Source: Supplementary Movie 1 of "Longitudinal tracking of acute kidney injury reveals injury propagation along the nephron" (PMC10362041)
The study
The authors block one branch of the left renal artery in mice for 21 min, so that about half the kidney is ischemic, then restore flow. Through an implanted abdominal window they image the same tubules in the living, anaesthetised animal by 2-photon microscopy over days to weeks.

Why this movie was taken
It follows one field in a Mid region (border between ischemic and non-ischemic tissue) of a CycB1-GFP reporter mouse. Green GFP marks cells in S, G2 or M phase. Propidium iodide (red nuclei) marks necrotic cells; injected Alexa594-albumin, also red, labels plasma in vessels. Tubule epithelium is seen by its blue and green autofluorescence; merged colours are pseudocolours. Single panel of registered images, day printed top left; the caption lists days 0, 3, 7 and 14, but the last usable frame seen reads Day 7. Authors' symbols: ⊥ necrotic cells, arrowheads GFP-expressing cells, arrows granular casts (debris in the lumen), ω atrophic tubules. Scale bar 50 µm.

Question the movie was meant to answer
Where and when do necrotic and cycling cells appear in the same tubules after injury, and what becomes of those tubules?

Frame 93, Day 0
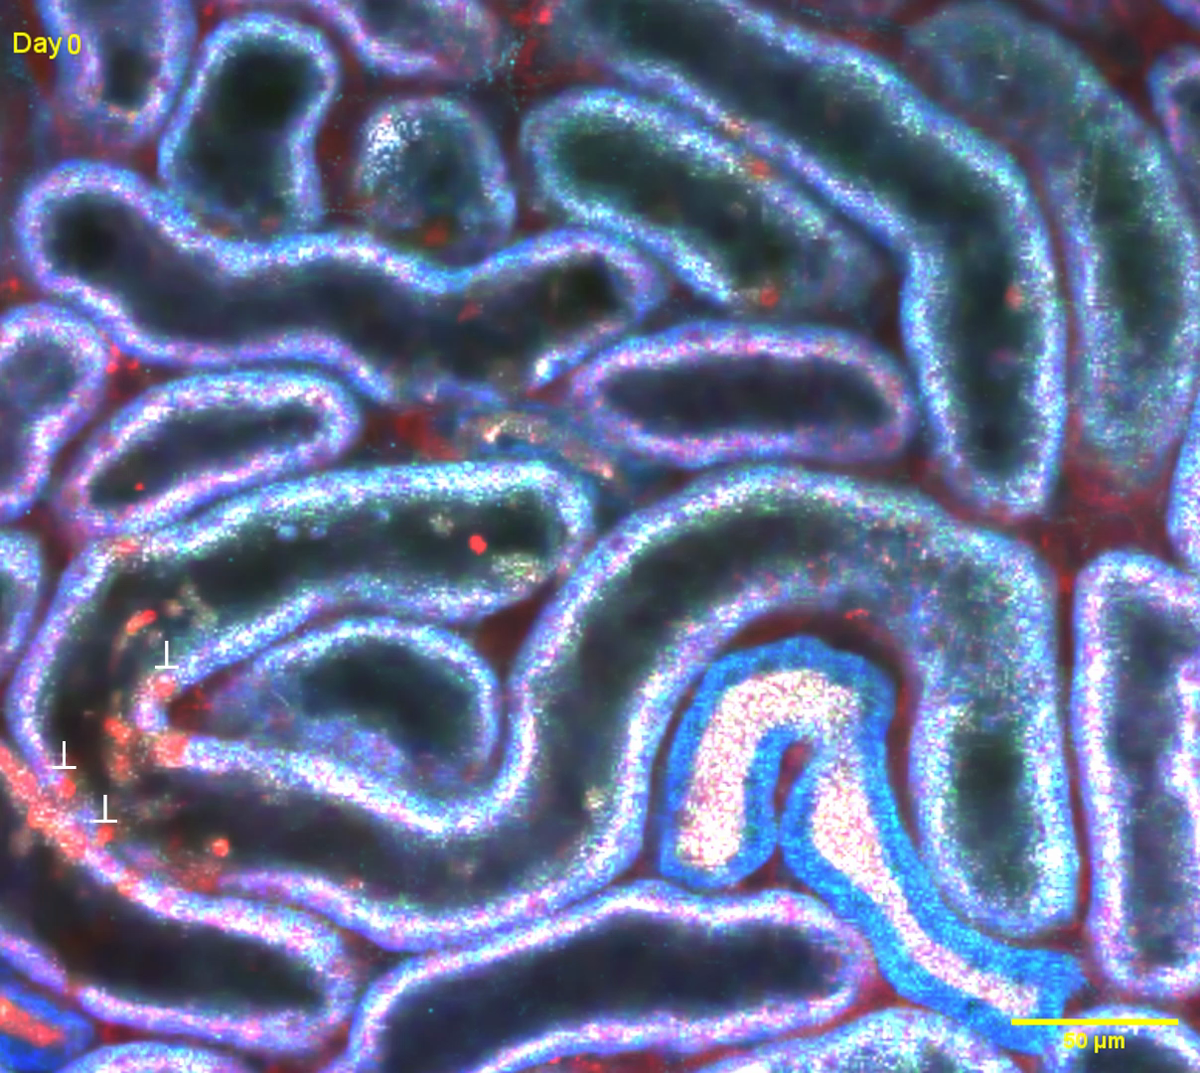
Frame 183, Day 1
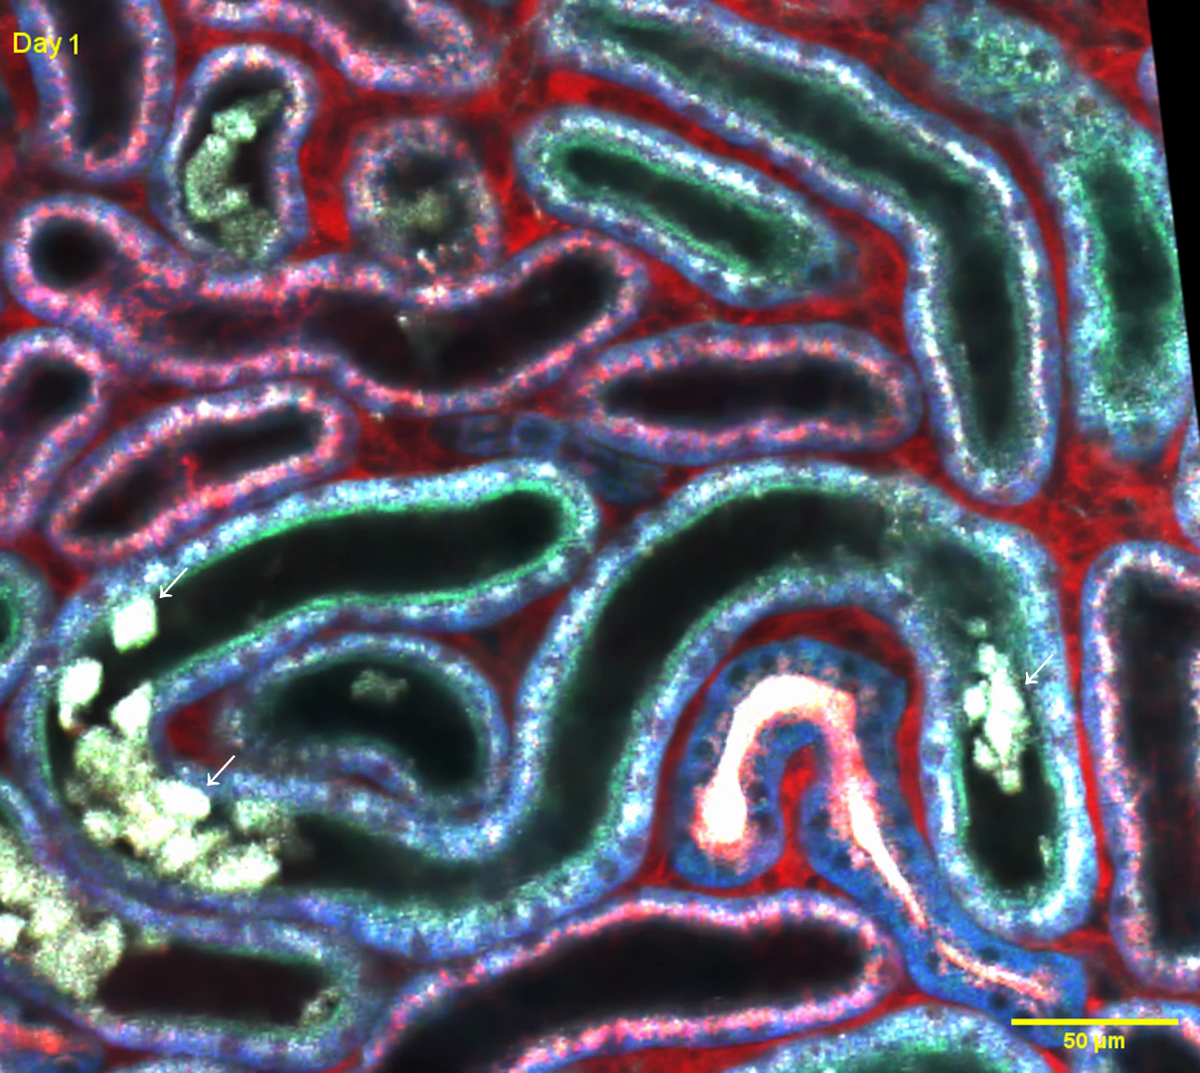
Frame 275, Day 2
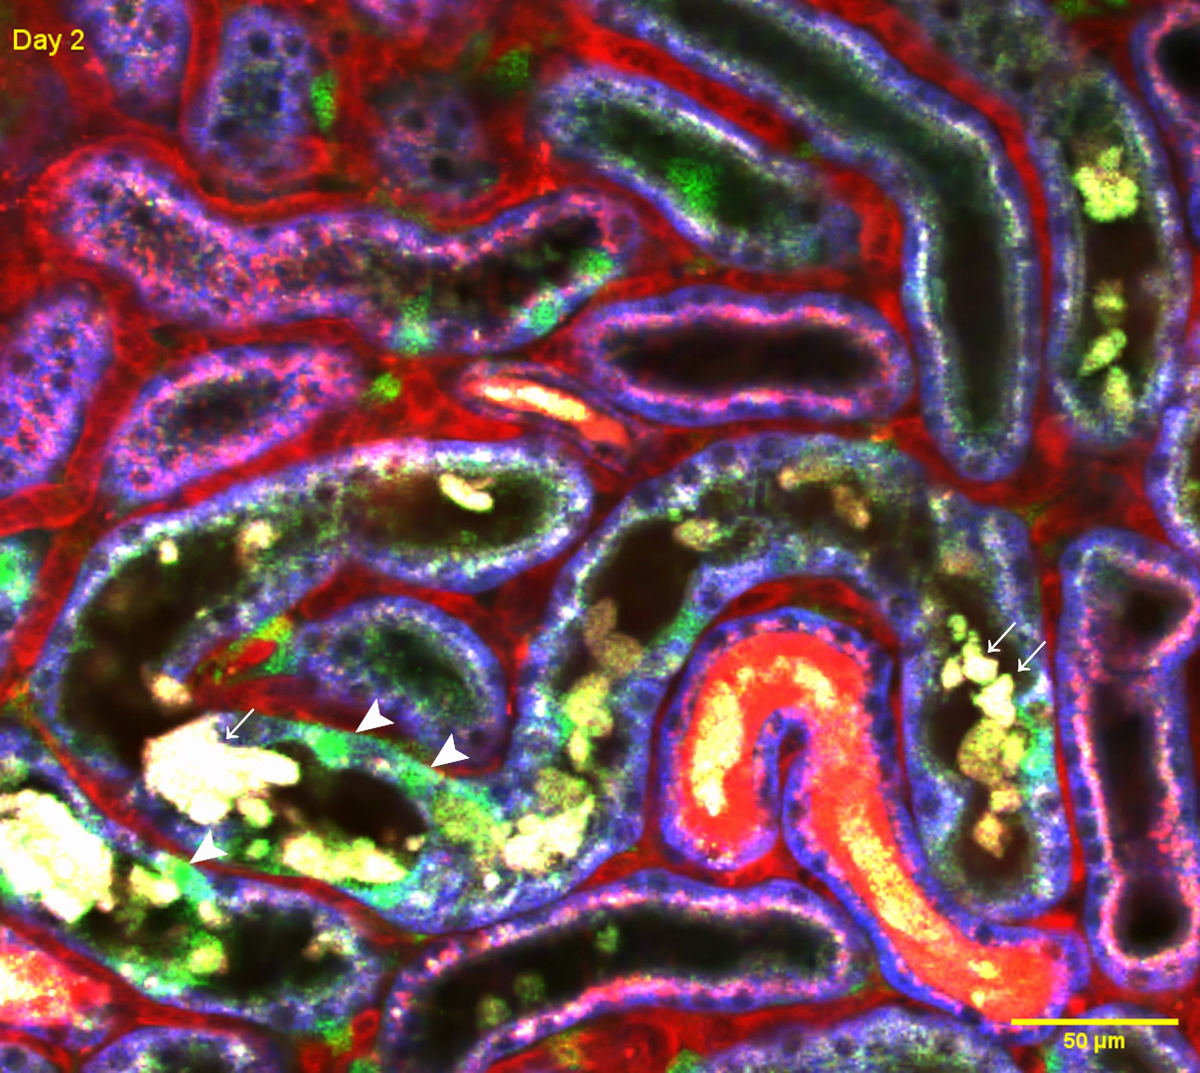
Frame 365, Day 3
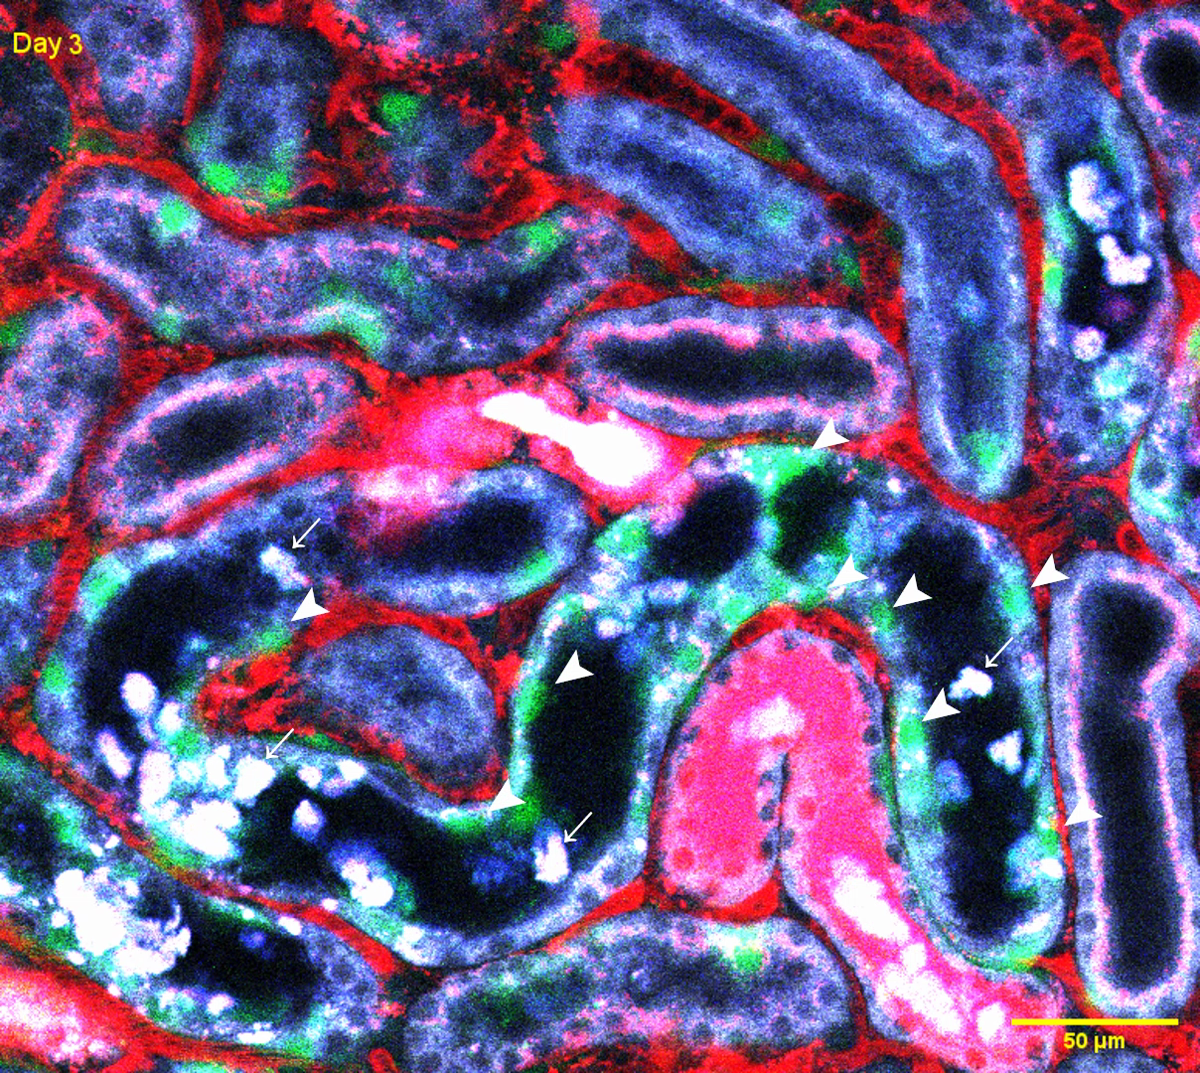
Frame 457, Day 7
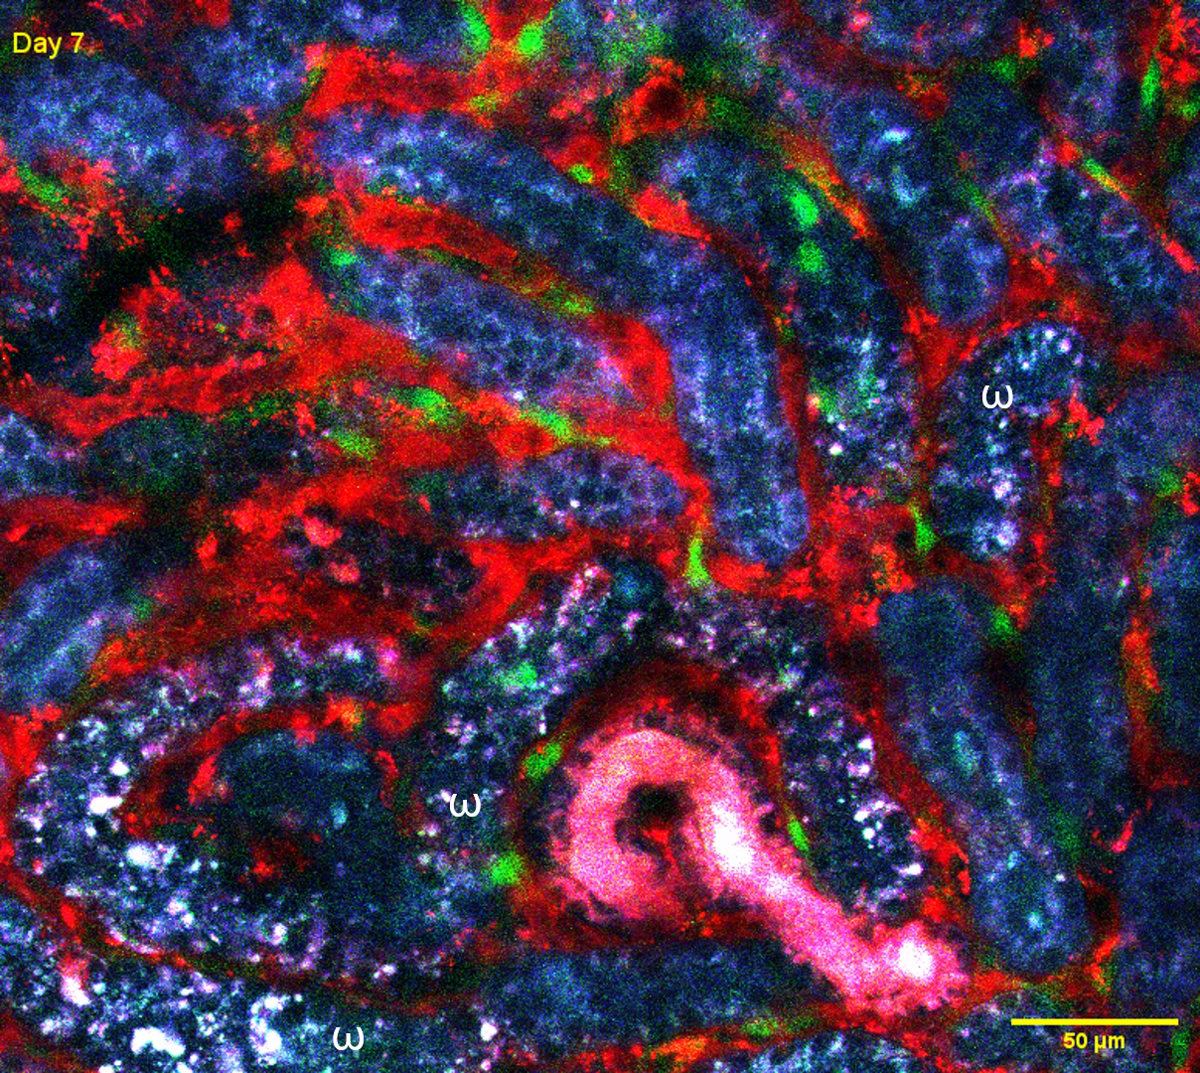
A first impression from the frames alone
Two tubules die at their contact point, suggesting a shared local cause. On Day 0 the propidium-iodide-positive cells cluster where two tubules abut, while the remaining walls of both look intact in this plane. By Day 1 casts occupy the matching stretch of both lumens. Segment-intrinsic sensitivity would predict scattered death or death along the length of each tubule, not a patch crossing from one to the other. A patch shared by neighbours fits failure of one peritubular capillary, or spread of damage between adjacent cells. The capillary explanation is inference, because blood flow is not resolved here. If correct, the unit of necrosis at the ischemic border is partly microvascular.

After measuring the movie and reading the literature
A dead patch spans two touching kidney tubules
In one image after a brief loss of blood supply, a small patch of dead cells spans two touching kidney tubule profiles, but the movie cannot show whether these are two separate tubules or whether a failed capillary killed them.

The tests that would decide the cause cannot be run on these stills: capillary flow at reflow, a z-stack of the two profiles, and time-lapse during Day 0. What follows concerns one patch, in one plane, on one day.

The patch is real. At the bend of the injured loop, red nuclei sit in the loop's outer wall and in the facing wall of the next profile. Blue autofluorescence falls at the same places, the paper's sign of a necrotic cell, so this is not just vessel dye. On Day 1 casts lie in both lumens, but casts also occur where no necrosis was seen.

The wording needs narrowing. The inner wall of the bend is also hit, about 44 µm from the neighbour's dead pixels, so death is not limited to the contact. The neighbour's patch leaves the frame. Both profiles are S2-like, and no junction is seen or excluded. The finding's own refutation, one tubule folded back, stays open.

Other movies give a mixed answer. In Movie 3, one ischemic field, a zone of blue loss crosses tubule outlines. Blue follows neighbours in 9 of 12 tubules (p=0.003) and 10 of 12 on re-run; three went the other way at first. The effect is strong at 15-25 µm and not significant at 8 µm, which favours a broad territory over spread at contacts. Gaps in the zone hold about half the plasma signal, which could be cause or result. In Movie 2, the comparable Mid field, the same test is not significant at any of six settings (p=0.08-0.32), though the movies do not differ significantly (p=0.28). There, six of six S1-like tubules have dead nuclei, and four of seven S2-like profiles have none; yet one S2-like profile touching a necrotic tubule has the highest density of all.

For the capillary idea, Movie 1 gives nothing in favour: plasma dye fills the gap beside the bend on Day 0 and a vessel between the profiles on Days 2-3. Flow was not measured, so brief failure is possible. Cell-to-cell spread is disfavoured but untested.

The paper circles this cluster as one PT-S2 injury area in Fig. 4b and displays multi-tubule necrosis in Fig. 1e, 2d and 3a. Capillary block and wave-like tubular death are published. I conclude: a true but ordinary local patch, perhaps territorial, cause undetermined.

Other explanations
1. The two profiles are one folded tubule or one nephron. About 25%. For: same S2-like class (G/B 0.86 versus 0.88-0.92; S1-like 0.71-0.75); both carry casts Days 1-3 and look atrophic Day 7; both leave the plane or frame. Against: no junction seen in the movie or Fig. 4b. Needs a z-stack.

2. Single peritubular capillary failure. About 10%. For: cross-profile patch; capillary block is known (PMC8947765). Against: dye-filled gap on Day 0 and vessel on Days 2-3. Dye is not flow; the contact itself could not be read on Day 0, where PI dominates red.

3. Spread of regulated necrosis between tubules. About 5%. For: wave-like death in isolated tubules (PMC8292346). Against: sharing in Movie 3 is weak at 8 µm and strong at 25 µm, the reverse of contact spread; blue-positive cells lie between dead runs; in the paper's laser experiment (7 mice) PI confirmed necrosis selective to targeted tubules, and Fig. 6b's legend notes no unspecific injury around them, although laser death may differ.

4. Segment-intrinsic vulnerability with chance adjacency. About 15%. For: Movie 2 has 55 PI nuclei in 6 of 6 S1-like tubules (about 33,700 µm2) and 0 in 4 of 7 S2-like profiles plus 1 distal. Against: the other 3 of 7 S2-like profiles hold 9, 2 and 1; s2a, touching necrotic C, has the highest density of all (3.48 per 1000 µm2). In Movie 1 the hit profiles are S2-like while nearby S1-like walls look intact. Classes in Movie 2 were by eye.

5. Artefact. Under 3%: blue loss at the same sites.

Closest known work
NEAREST: PMC10362041 (source; opened) already displays this cluster and circles it as one injury area (Fig. 4b). Left as new: only the remark that it spans two profiles and both walls of the bend, and the cross-tubule measurement in Movie 3.
PMC8947765 (opened, passages): after 60 min renal ischaemia and reperfusion, cortical peritubular capillaries constrict and block near pericytes in vivo; perfused cortical capillary length falls 67%; Rho kinase inhibition lowers Kim-1. Same: local capillary failure linked to tubule injury. Differs: passages read do not pair single blocked capillaries with PI+ patches across neighbouring tubules.
PMC8292346 (opened, passages): non-random, wave-like ferroptotic death in primary tubular cells and isolated tubules. Same: contiguous death. Differs: not between tubules in vivo.
PMC10519276 (not opened; search opening only): red-cell trapping in medullary capillaries and tubular injury.
A search for focal capillary occlusion with death clusters across neighbouring tubules gave no direct match; five searches in all.

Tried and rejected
- Automatic interstitium mask: also picked up lumens; its correlations (0.57, 0.46, 0.17) are not used.
- Strict blue threshold on the neighbour wall under-called the visible low-blue stretch; the plot is quoted separately.
- Tracing the contact vessel on Day 0 failed: the search locked onto PI+ cells.
- First robustness script returned nothing; re-run downsampled.
- 8 µm neighbour scale in Movie 3 not significant; Movie 3 versus Movie 2 not significant (p=0.28), so no claim that IR and Mid differ.
- Casts as markers of death site: rejected.
- Outlines, gap points and Movie 2 classes were hand-drawn, unblinded; the units are tubules or points within single fields, not mice.

